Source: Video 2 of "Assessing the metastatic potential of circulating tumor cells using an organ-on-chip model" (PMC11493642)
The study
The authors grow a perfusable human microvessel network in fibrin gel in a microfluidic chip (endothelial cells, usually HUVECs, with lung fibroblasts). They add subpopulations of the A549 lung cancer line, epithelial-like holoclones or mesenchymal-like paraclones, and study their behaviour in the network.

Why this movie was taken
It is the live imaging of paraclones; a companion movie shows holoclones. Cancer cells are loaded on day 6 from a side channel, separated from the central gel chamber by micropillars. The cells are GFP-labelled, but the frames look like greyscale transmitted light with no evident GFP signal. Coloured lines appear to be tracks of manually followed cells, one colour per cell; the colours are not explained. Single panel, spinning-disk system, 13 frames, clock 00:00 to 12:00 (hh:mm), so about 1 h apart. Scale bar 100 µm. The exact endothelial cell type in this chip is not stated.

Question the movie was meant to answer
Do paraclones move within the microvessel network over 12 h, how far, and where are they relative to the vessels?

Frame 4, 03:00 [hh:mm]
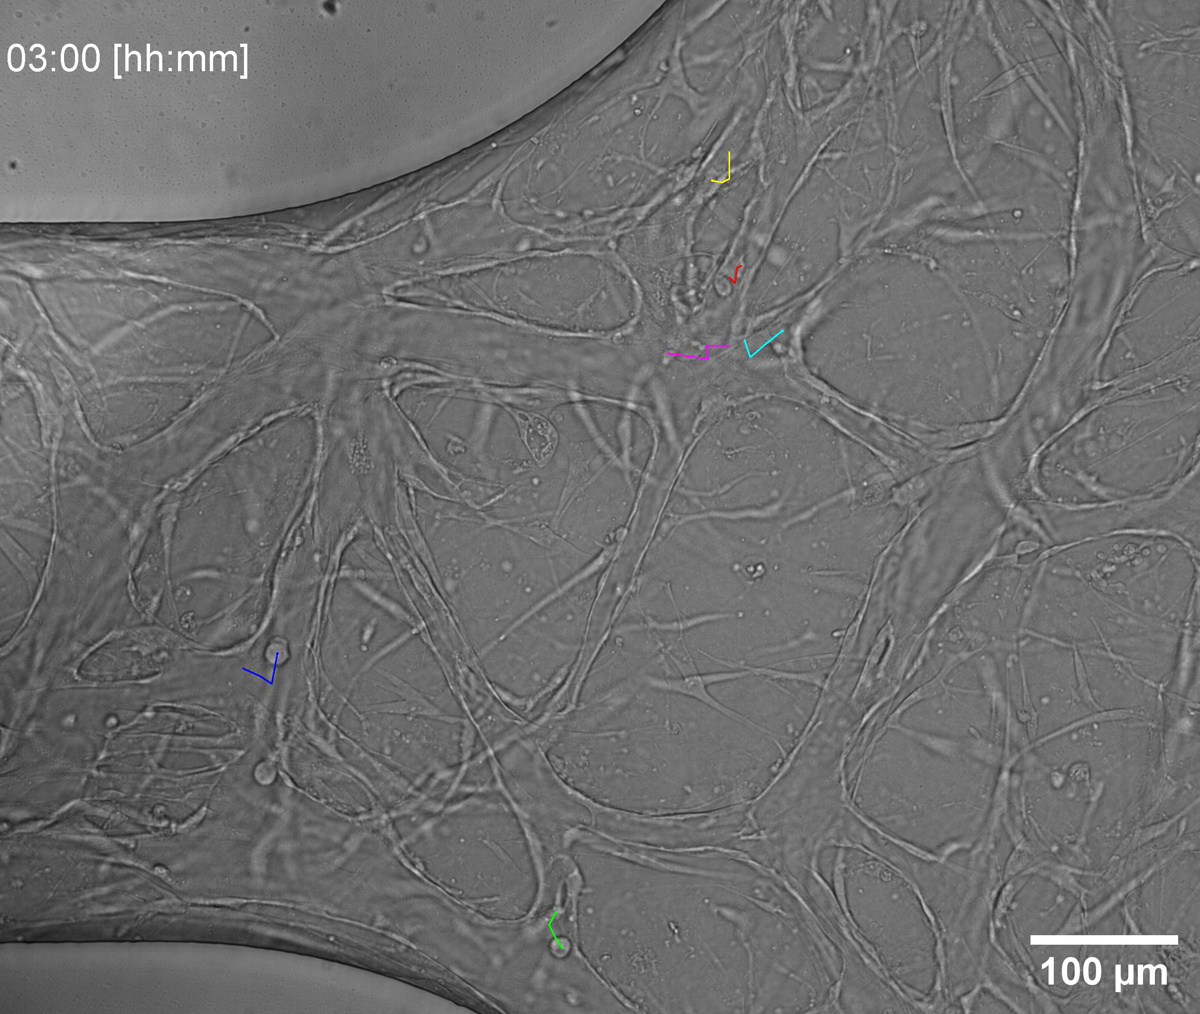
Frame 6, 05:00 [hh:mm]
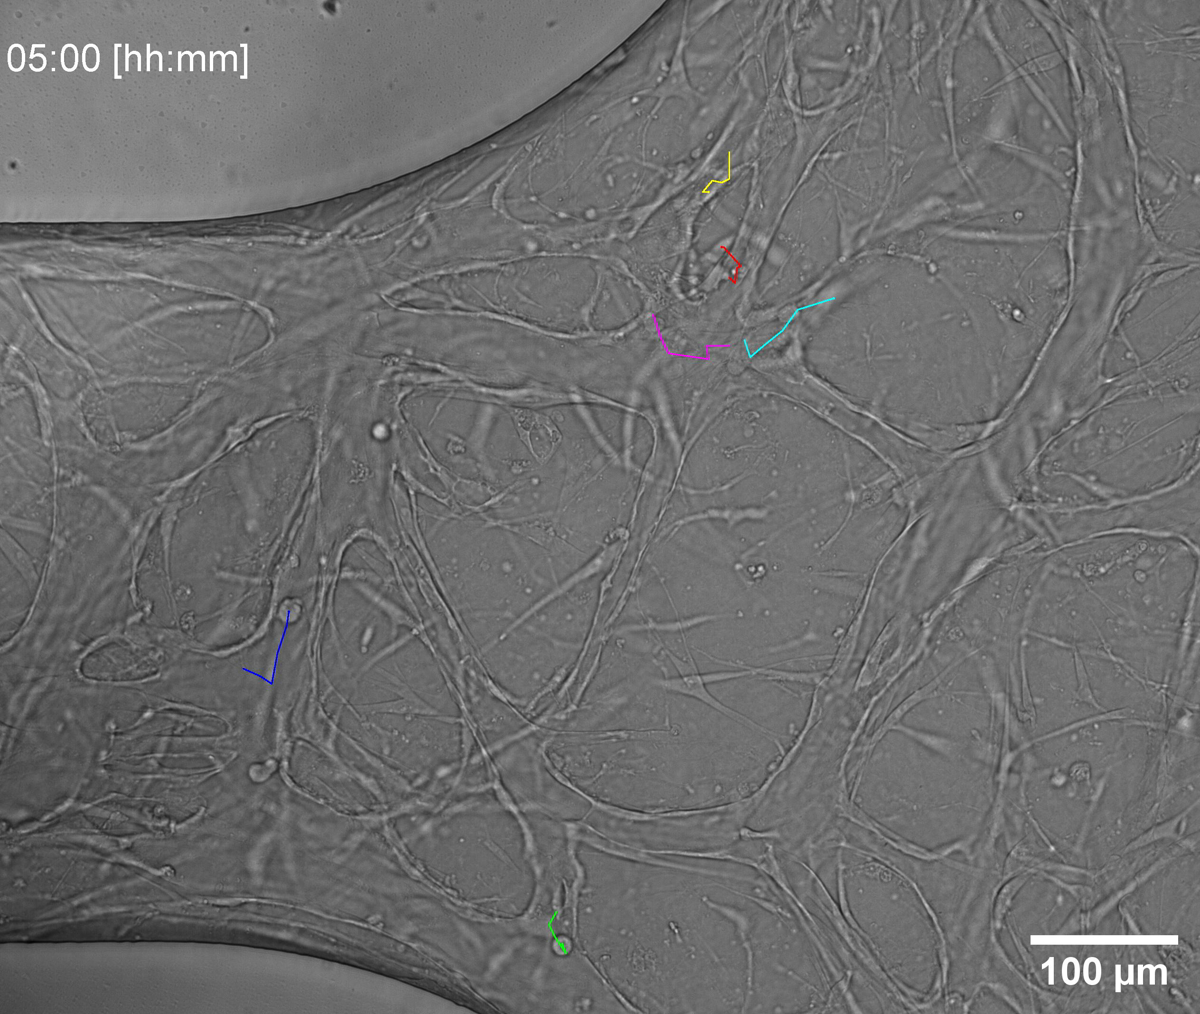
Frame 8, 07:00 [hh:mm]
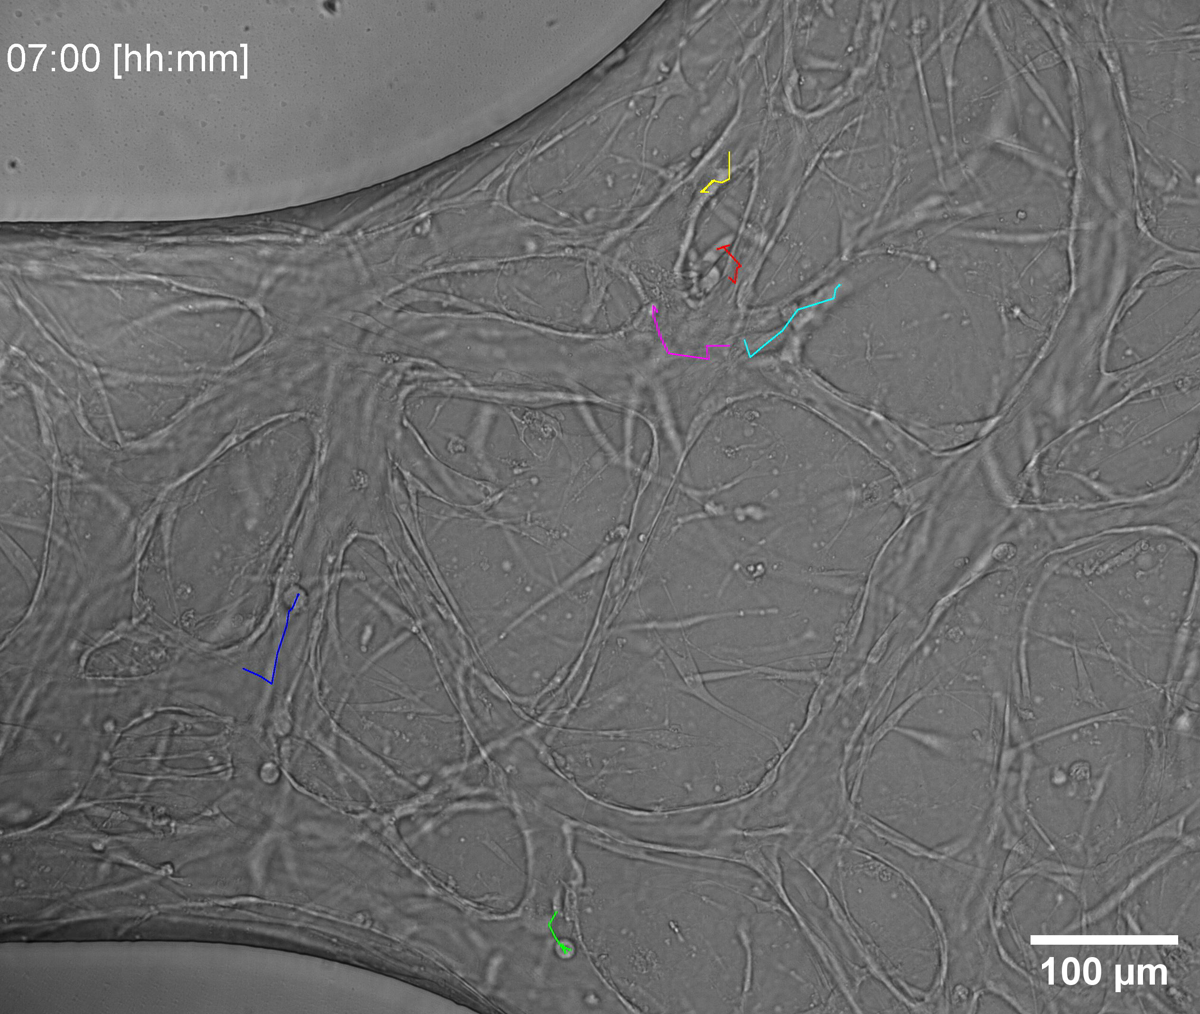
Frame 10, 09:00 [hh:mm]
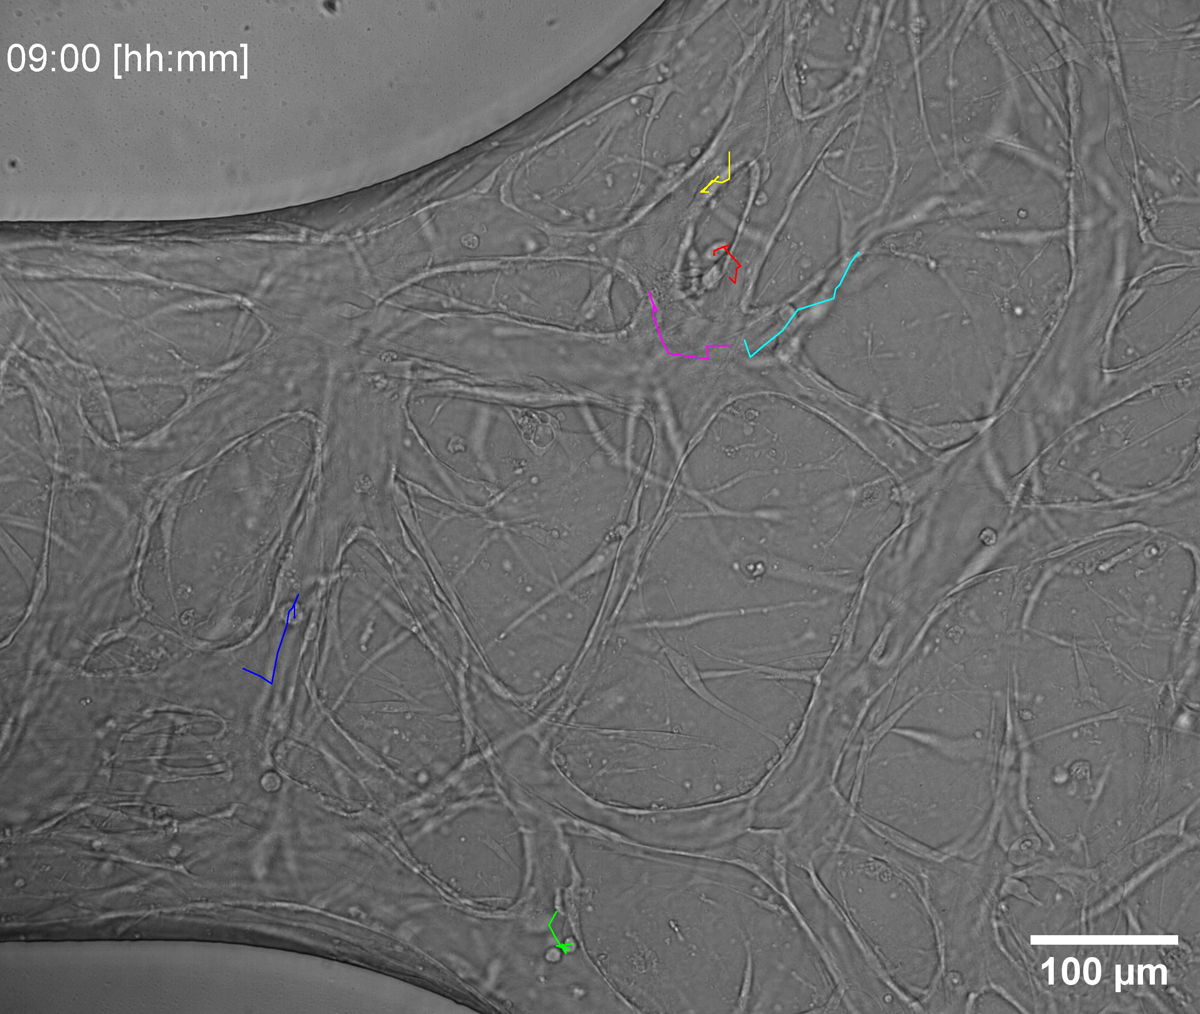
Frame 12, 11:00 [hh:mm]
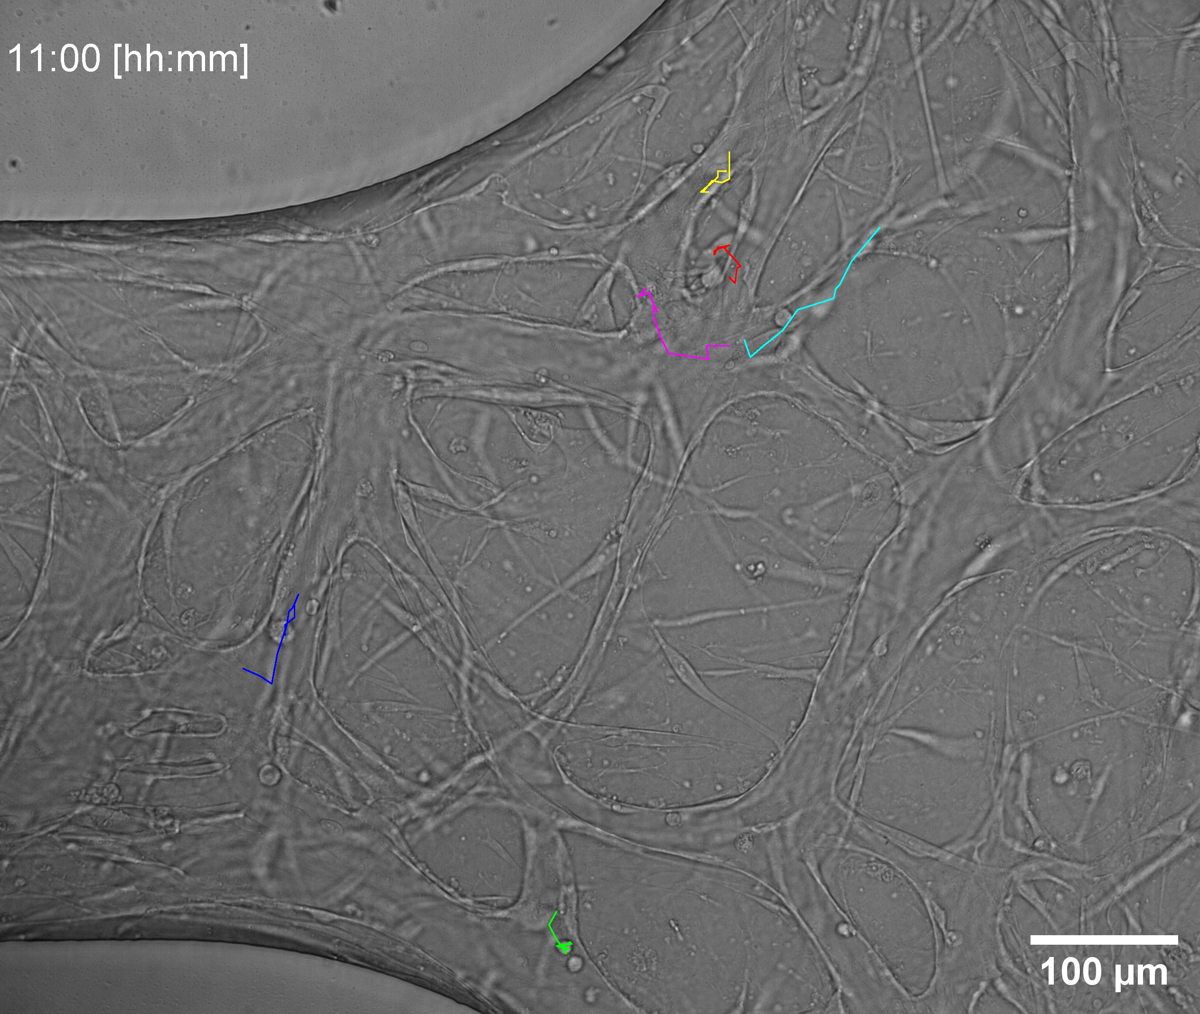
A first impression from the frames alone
A round cell parked for hours may have been released, then moved faster than any tracked cell. Seen: a blurred round body lies close to the same place from about 02:00 to 06:00; from 08:00 a sharper round granular cell lies nearby, then moves away from the entry, reverses at 10:00 and goes toward the entry, with its longest step (about 60 µm) between 11:00 and 12:00. Inference: if these are one cell, it was anchored for hours, changed depth, and then became mobile without spreading. Detachment into slow or oscillating lumen flow, or fast amoeboid crawling, would both fit. The tracked cells do not include it, so the published tracks may miss the most mobile behaviour.

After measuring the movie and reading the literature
Untracked small round cell shifts inside a vessel
One small round body that nobody tracked wandered slowly for about seven hours and then seemed to move back and forth by up to about 63 µm in an hour; whether it is a cancer cell, whether it is the same body throughout, and what moved it cannot be settled from one picture an hour.

What cannot be settled comes first. The frames carry no fluorescence, so this body cannot be called a cancer cell. They come an hour apart, so the late frames cannot be proved to show one body: a template search and a residual detector each lost it in several of them. What remains is what the eye sees, a compact granular disc in 6 of 6 late frames.

With that limit, one round body near the upper pillar is visible from the first frame. The first reader called it parked. It was not: in 6 of 7 hours between 01:00 and 08:00 it moved 8-13 µm, while fixed features moved at most 1.8 µm. It then appears to step 31 µm away from the entry, 45 µm back, 24 µm, and 63 µm toward the entry. None of the six coloured tracks has an hourly segment above about 25 µm. So within this movie it would be the fastest, if the linking holds.

The cause is untested. Its round outline and reversals suggest a loosely held body being shifted, and loose round bodies also come and go in the holoclone movie. But when I compared it with other moving bodies, support for shared flow was mixed: 3 of 5 comparisons agreed in direction, one of those meaningless, one was partial and one opposed, and the sizes of movement differed severalfold. The authors describe the chip as static after loading. I put passive shifting at 45%, a linking error at 30%, crawling at 20%, and wall remodelling at 5%. Size hints at something smaller than the rounded cancer cells, but two sizing methods disagree.

The published result is not disturbed. The body's mean speed of about 0.34 µm/min sits inside the paraclone spread. Figure 6A already has 2 of 15 tracks with straight segments of about 350-400 µm, so the idea that the published tracks miss the most mobile behaviour fails. The body matches no plotted endpoint and is not mentioned in the passages read. All six figures were opened, with the supplement text and one supplementary page.

The nearest paper opened, PMC4668571, already shows tumour cells loosely associated with endothelium that roll or stay suspended. What is left is one unidentified body in one movie; the long-dwell pattern appeared in 0 of 1 testable companion movie. GFP frames every few minutes with tracer beads would decide it. Interest is low.

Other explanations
1. Different bodies in successive frames: about 30%, for f9-f13 only. For: 4 steps of 24-63 µm exceed the body's diameter, both automatic linking tests failed in several of those frames, and other loose bodies exist. Against: by eye one granular disc is present in each frame and texture looks alike. Another small body is also visible in the vessel in f11-13, but it is followed separately.
2. Active rounded (amoeboid) crawling: about 20%. For: wall contact, reversals, and a top speed near 1 µm/min, which is within reach of crawling cells (general knowledge). Against: no visible elongation or protrusion, but hourly frames could miss them.
3. Vessel remodelling carrying an attached body: about 5%. The body is seen clear of the wall in f10 and f13.
4. Stage drift or global refocus: rejected by fixed features and flat field sharpness.

Figures sum to 100% with the best case.

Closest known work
Nearest opened: PMC4668571 (by passages). HeLa cells on an endothelial layer on a chip: under flow they float, roll, slow and stop, and in static conditions some remain suspended for 2 h. Same: tumour cells loosely associated with endothelium. Differs: flat layer, imposed flow, 2 h, and no late release in the passages read.

PMC11493642 (source; opened). Paraclones moving up to hundreds of µm in the same chip; does not separate crawling from carriage or mention this body.

PMC8222393 (opened by passages). Injected tumour cells stably adhered by 3 h in zebrafish, then endothelial remodelling; no late release in the passages read.

PMC6298998 (opened by passages). Breast lines perfused into self-assembled networks, unbound cells removed, extravasation scored; no dwell-and-move tracking in the passages read.

PMC2684591 and PMC7928530: search results only, not opened.

Left as new: at most one unidentified body that may become mobile about seven hours after imaging began in a nominally static network.

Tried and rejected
Drift and refocus as causes: rejected. Template search and temporal residual as proof of identity: both failed in several late frames; the residual control succeeded in 2 of 2. Size as proof that it is not a cancer cell: ring fits suggest smaller, circle detection is inconsistent. Shared flow: mixed, 5 body-intervals, no firm support. Match to a plotted endpoint in Figure 6A: none. My earlier 65% for passive carriage is lowered to 45%.

